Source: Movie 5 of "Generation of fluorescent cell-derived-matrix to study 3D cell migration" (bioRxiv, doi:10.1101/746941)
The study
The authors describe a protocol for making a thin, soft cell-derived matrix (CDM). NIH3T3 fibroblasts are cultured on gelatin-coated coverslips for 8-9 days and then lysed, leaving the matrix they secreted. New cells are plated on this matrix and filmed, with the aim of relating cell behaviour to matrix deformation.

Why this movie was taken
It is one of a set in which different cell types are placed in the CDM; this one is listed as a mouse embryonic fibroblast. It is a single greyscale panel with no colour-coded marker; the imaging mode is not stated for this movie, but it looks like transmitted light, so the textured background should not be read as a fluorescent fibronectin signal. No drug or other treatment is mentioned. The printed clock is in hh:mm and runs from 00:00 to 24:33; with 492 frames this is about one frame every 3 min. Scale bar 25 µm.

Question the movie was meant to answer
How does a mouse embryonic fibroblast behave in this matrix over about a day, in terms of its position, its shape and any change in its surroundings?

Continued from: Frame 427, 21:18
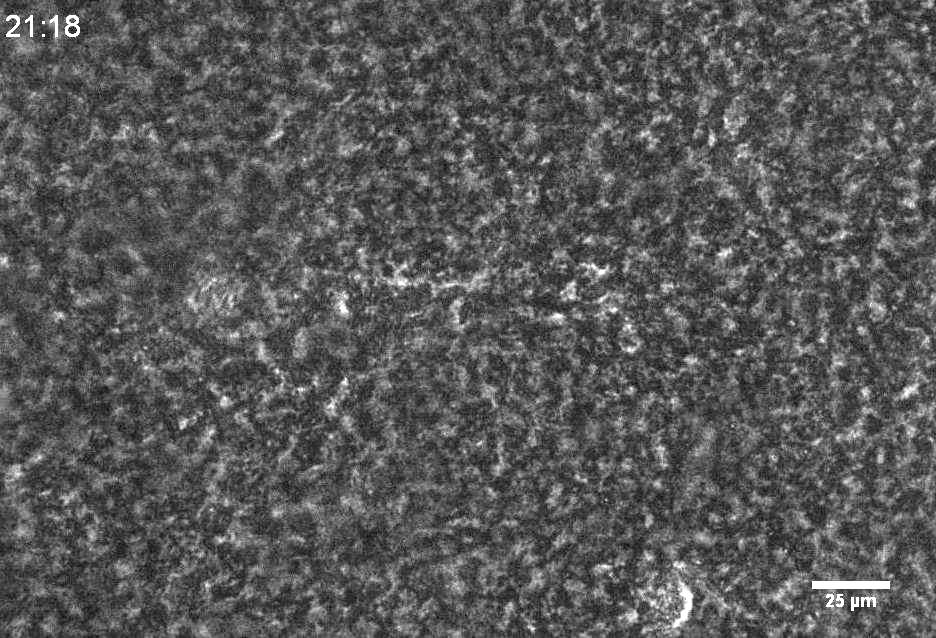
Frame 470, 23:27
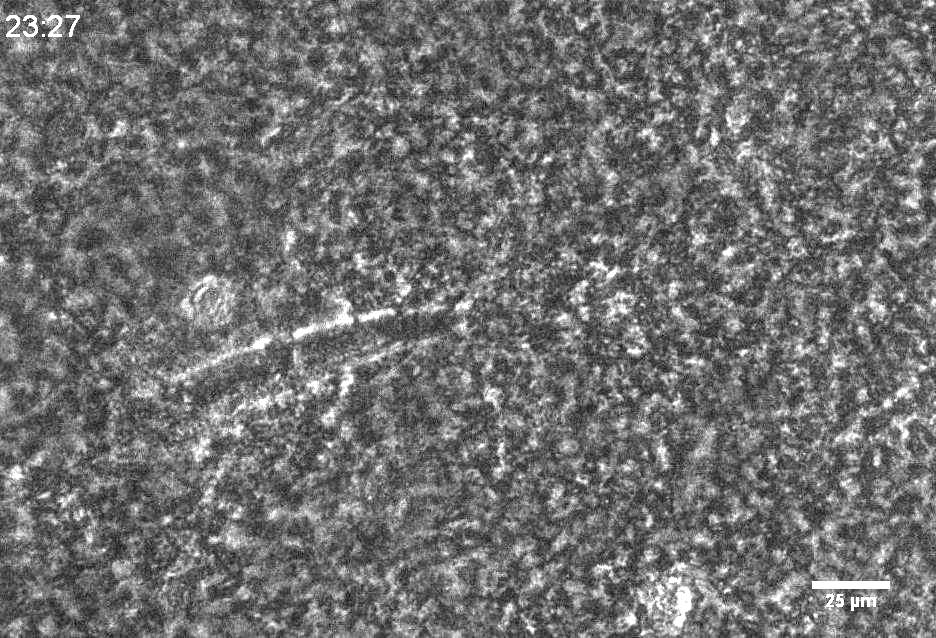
The spindle-shaped cell regains a distinct outline and extends slowly past the round body instead of retreating from it. By 21:39 both margins have reappeared along much of their length, too quickly and broadly for simple crawling in from outside. The cell therefore probably stayed flattened or out of focus at 21:18, and the tip withdrawal I tentatively read as repulsion was at most temporary.

The traceable tip then gains about 18 µm by 23:27, passing within roughly 5 µm of the round body, while the trailing end withdraws less. This suits slow actin-driven extension with partial rear release, leaving a gently curved cell about 100 µm long and narrower behind.

The margin facing the round body straightens, brightens and shifts inward by about 5 µm, while the opposite margin hardly moves. Myosin II tension between adhesions could pull that edge taut and line up matrix along it, though edge optics also contribute. More distant mesh shows no clear convergence, and the round body remains unspread.

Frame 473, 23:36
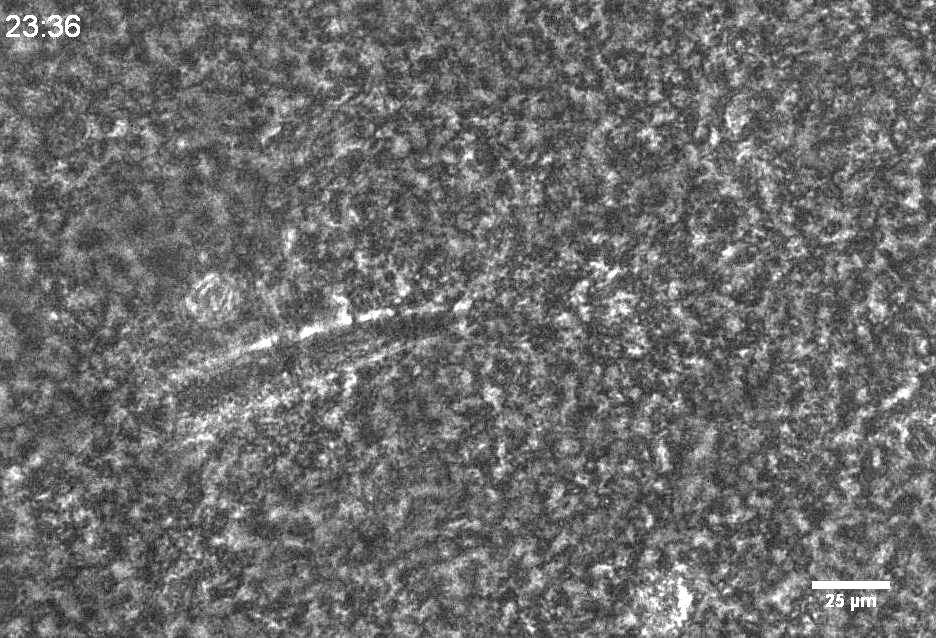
The spindle-shaped cell is holding its overall position while its front, just past the round body, reorganises and pulls. The margin facing away from the round body becomes straighter and traceable a few micrometres farther forward, most clearly from 23:33, and the frayed strand that had bent away from its end weakens. Local actin-driven spreading, with adhesions re-forming along the cell axis, could do this, and the strand may be matrix drawn into line or released from a lateral attachment. A slight focus change could produce part of the effect.

Over these nine minutes mesh beside the front moves back toward the cell body by up to about 2 µm, and mesh beyond the tip by about 0.6 µm, while mesh around the trailing end does not move measurably. A brief bout of myosin II tension acting through front adhesions would pull fibres in this one-sided way.

The opposite margin and the trailing end barely move, so no rear release accompanies the pull. A short transverse line across the cell fades only at the last time point, too briefly to interpret. The round body stays unspread.

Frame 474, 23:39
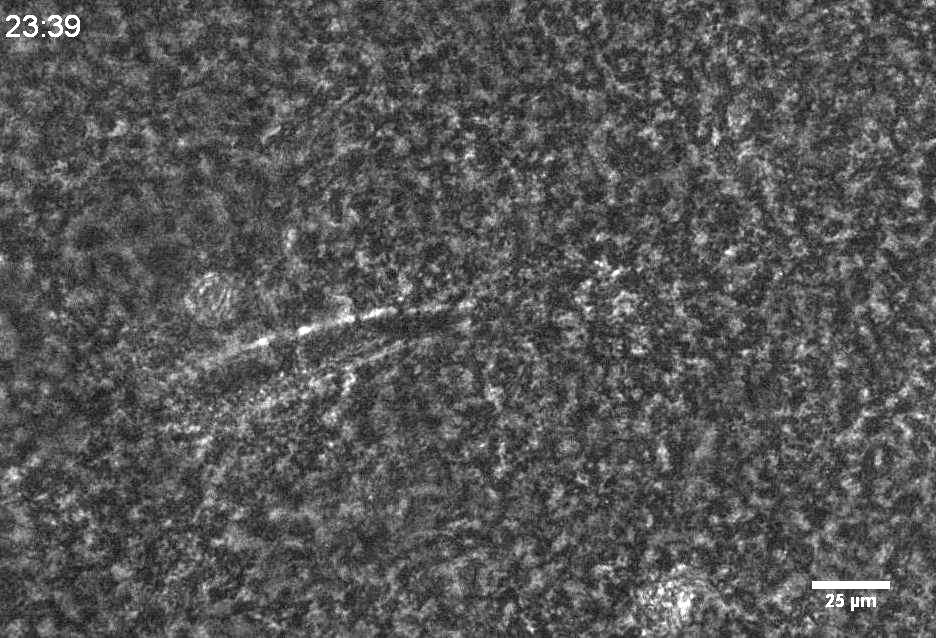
The spindle-shaped cell keeps its shape while its matrix springs apart. In these three minutes mesh beside and beyond the front moves about 0.6 µm away from the cell body, and mesh along the rear half and behind the tail about 0.5-0.8 µm the other way, so fibres along the axis separate by roughly 1.3 µm. Falling myosin II tension, with the elastic matrix recoiling at both ends, explains this best. Contraction and relaxation alternating over about eight minutes are known from fibroblasts in such matrices (PMC9395190). Both margins keep their course and spacing, with no resolvable advance or rear release. The overall dimming reflects illumination or exposure, not cell thinning or matrix loss.

At the front, the margin facing away from the round body is again frayed, with a short strand bending off it, and the faint transverse line across the cell has returned. The straightening at 23:36 was therefore reversible, more like a transient pull than lasting spreading, although a small focus change may contribute.

The lower refractile body loses its bright one-sided margin and looks grainy again. Its outline hardly moves, so tilt or focus is as plausible as cortical relaxation. The round body remains unspread.

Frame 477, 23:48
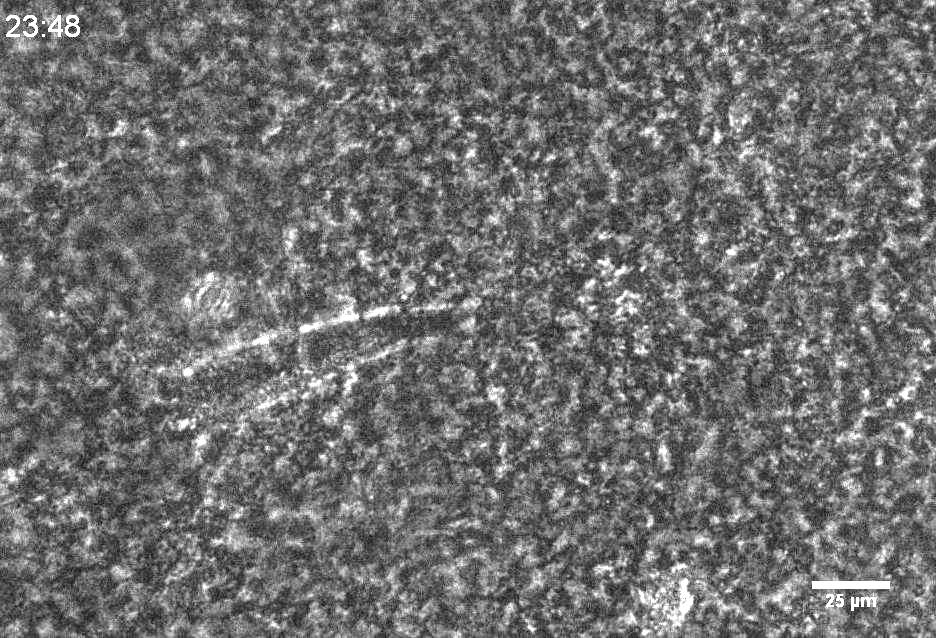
The spindle-shaped cell stays anchored, with no measurable advance of its front or release of its rear over these nine minutes, but its grip on the mesh goes on slackening. Fibres ahead of the front move about 1 µm away from the cell and fibres behind the tail about 0.7 µm the other way, continuing the separation that began at 23:39. Adhesions that hold while myosin II tension falls would let the elastic matrix recoil without moving the cell; a cell that stretches and pushes is less likely, since its ends stay put.

The margin facing the round body gradually sharpens toward the front, along a path already faintly visible at 23:39. That could be matrix lining up along it, but the field also brightens and focus may contribute. The bright spot near its tip appears only at 23:48, too briefly to call an adhesion or a ruffle.

The transverse line weakens and returns at the same place, so it is probably a real structure, such as a matrix fibre crossing the cell or an internal boundary, rather than noise.

The lower refractile body regains its one-sided bright margin without moving, favouring tilt, focus or reversible cortical activity over lasting relaxation. The round body remains unspread.

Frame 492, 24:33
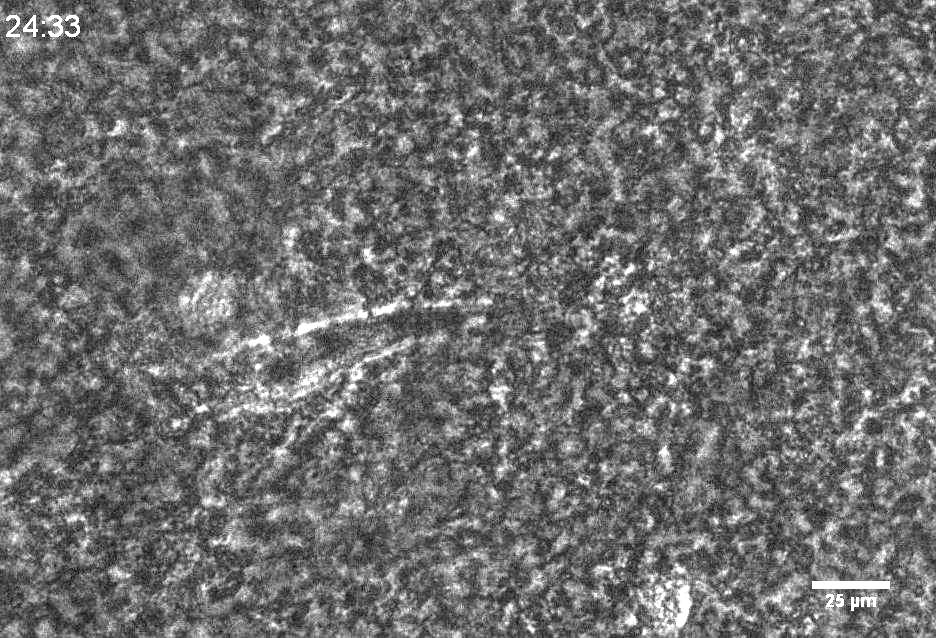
The spindle-shaped cell stays anchored, lets its matrix relax further and then reorganises the flank facing away from the round body. Until about 24:18 mesh ahead of the front and mesh behind the tail keep moving apart, by about 3.5 µm along the cell axis, so myosin II tension on the fibres is probably still falling. After that the separation all but stops.

The strand that bent off its front weakens after 24:03. From about 24:12 grainy material thickens along the forward half of the flank, and by 24:33 it forms a broad, curved band beside a small, smooth, dark patch. Just outside this flank, a short stub lengthens from about 24:18 into an oblique strand roughly 25 µm long, while mesh beside the front shifts inward by under 1 µm. A new, local pull along this side would fit, gathering matrix or extending a side process; ruffling, redistribution of cell contents or focus could contribute. The patch might be the nucleus, but nothing identifies it.

The transverse line fades over the last 15 minutes, so a permanent crossing fibre is less likely than I suggested. The margin facing the round body keeps its course but fades toward the front. The round body ends the day unspread, so it is probably non-adherent or dead.

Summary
A fibroblast moves through a cell-derived matrix by extending an actin-driven front, gripping fibres through integrins and pulling with myosin II until its rear releases. None of these molecules is labelled here, so that mechanism comes from other work. The compact body present at 00:00 loses its refractile rim within an hour but never spreads, so it is probably dead or non-adherent.

The working cell is a spindle about 14 µm wide, probably present from the start as a dark lane beside the round body and distinct by 05:36. It slides away from a smooth, lobed patch, which stays behind, and by 09:18 has moved its tail some 70 µm. Its rear then withdraws roughly 40 µm between 10:21 and 11:24. After 13:30 the cell apparently reverses, advances in jumps separated by pauses, and broadens near the lobed patch by 19:45. Its outline fades at 21:18 and returns by 21:39. By 23:27 it is a curved spindle about 100 µm long that has passed the round body. It then stays anchored to 24:33 while its matrix relaxes and one flank reorganises.

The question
The movie answers most of this, if the spindle is one cell throughout; its outline is lost at times, notably at 16:39 and 21:18. In position, it leaves, reverses and returns: its leading end moves roughly 160 µm between 13:33 and 23:27, about 16 µm/h on average. In shape, it stays mostly spindle-like, with a blunt or wedge-shaped end (12:24, 13:33), a broadened front (19:45) and a long curved body (23:27, 24:33).

Its surroundings deform over distances of about 100 µm, not just at its edges. Mesh beneath it shifts by up to about 9-12 µm in its direction of travel during 06:12-09:18 and 13:33-16:39. Mesh across its front gathers by about 18 µm during 16:39-19:45, and spreads apart again by about 7 µm between 23:27 and 24:33. Early in the movie, and beside other cells, the source of the pull is less certain. Without labelled matrix, fibres lining the cell cannot be separated from its edges, and force is not measured.

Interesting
1. The spindle-shaped cell reverses and moves in jumps: withdrawal to 11:24, re-advance after 13:30, then a jump of about 40 µm between 15:36 and 16:09. Rear adhesions may hold until tension breaks them. In the 10:21 withdrawal the matrix is hauled about 6 µm first and then stops while the rear goes on, as slipping adhesions would allow. Confidence is moderate for the pauses, low for the cause. Labelled paxillin and a nuclear marker, with and without mild myosin II inhibition, would test it.

2. The matrix contracts and springs back in bouts: partial recoil at 17:45-18:10, separation at 19:45-20:21, renewed gathering to 21:18, then relaxation from 23:39. Along the cell's path roughly half of the displacement present at 19:45 has recovered by 24:33. That suits the elastic behaviour measured in such matrices (PMC9395190). Confidence is high that the mesh moves, moderate that it recoils elastically. Labelled fibronectin, followed by removal of the cell, would show how much deformation persists.

3. The round body remains unspread all day on matrix that apparently supports a migrating neighbour. It is carried by the mesh rather than moving itself. This could be death or failed adhesion, rather than an unsuitable matrix. Confidence is high that it stays unspread, low about why. A viability dye and active-integrin staining would distinguish these.

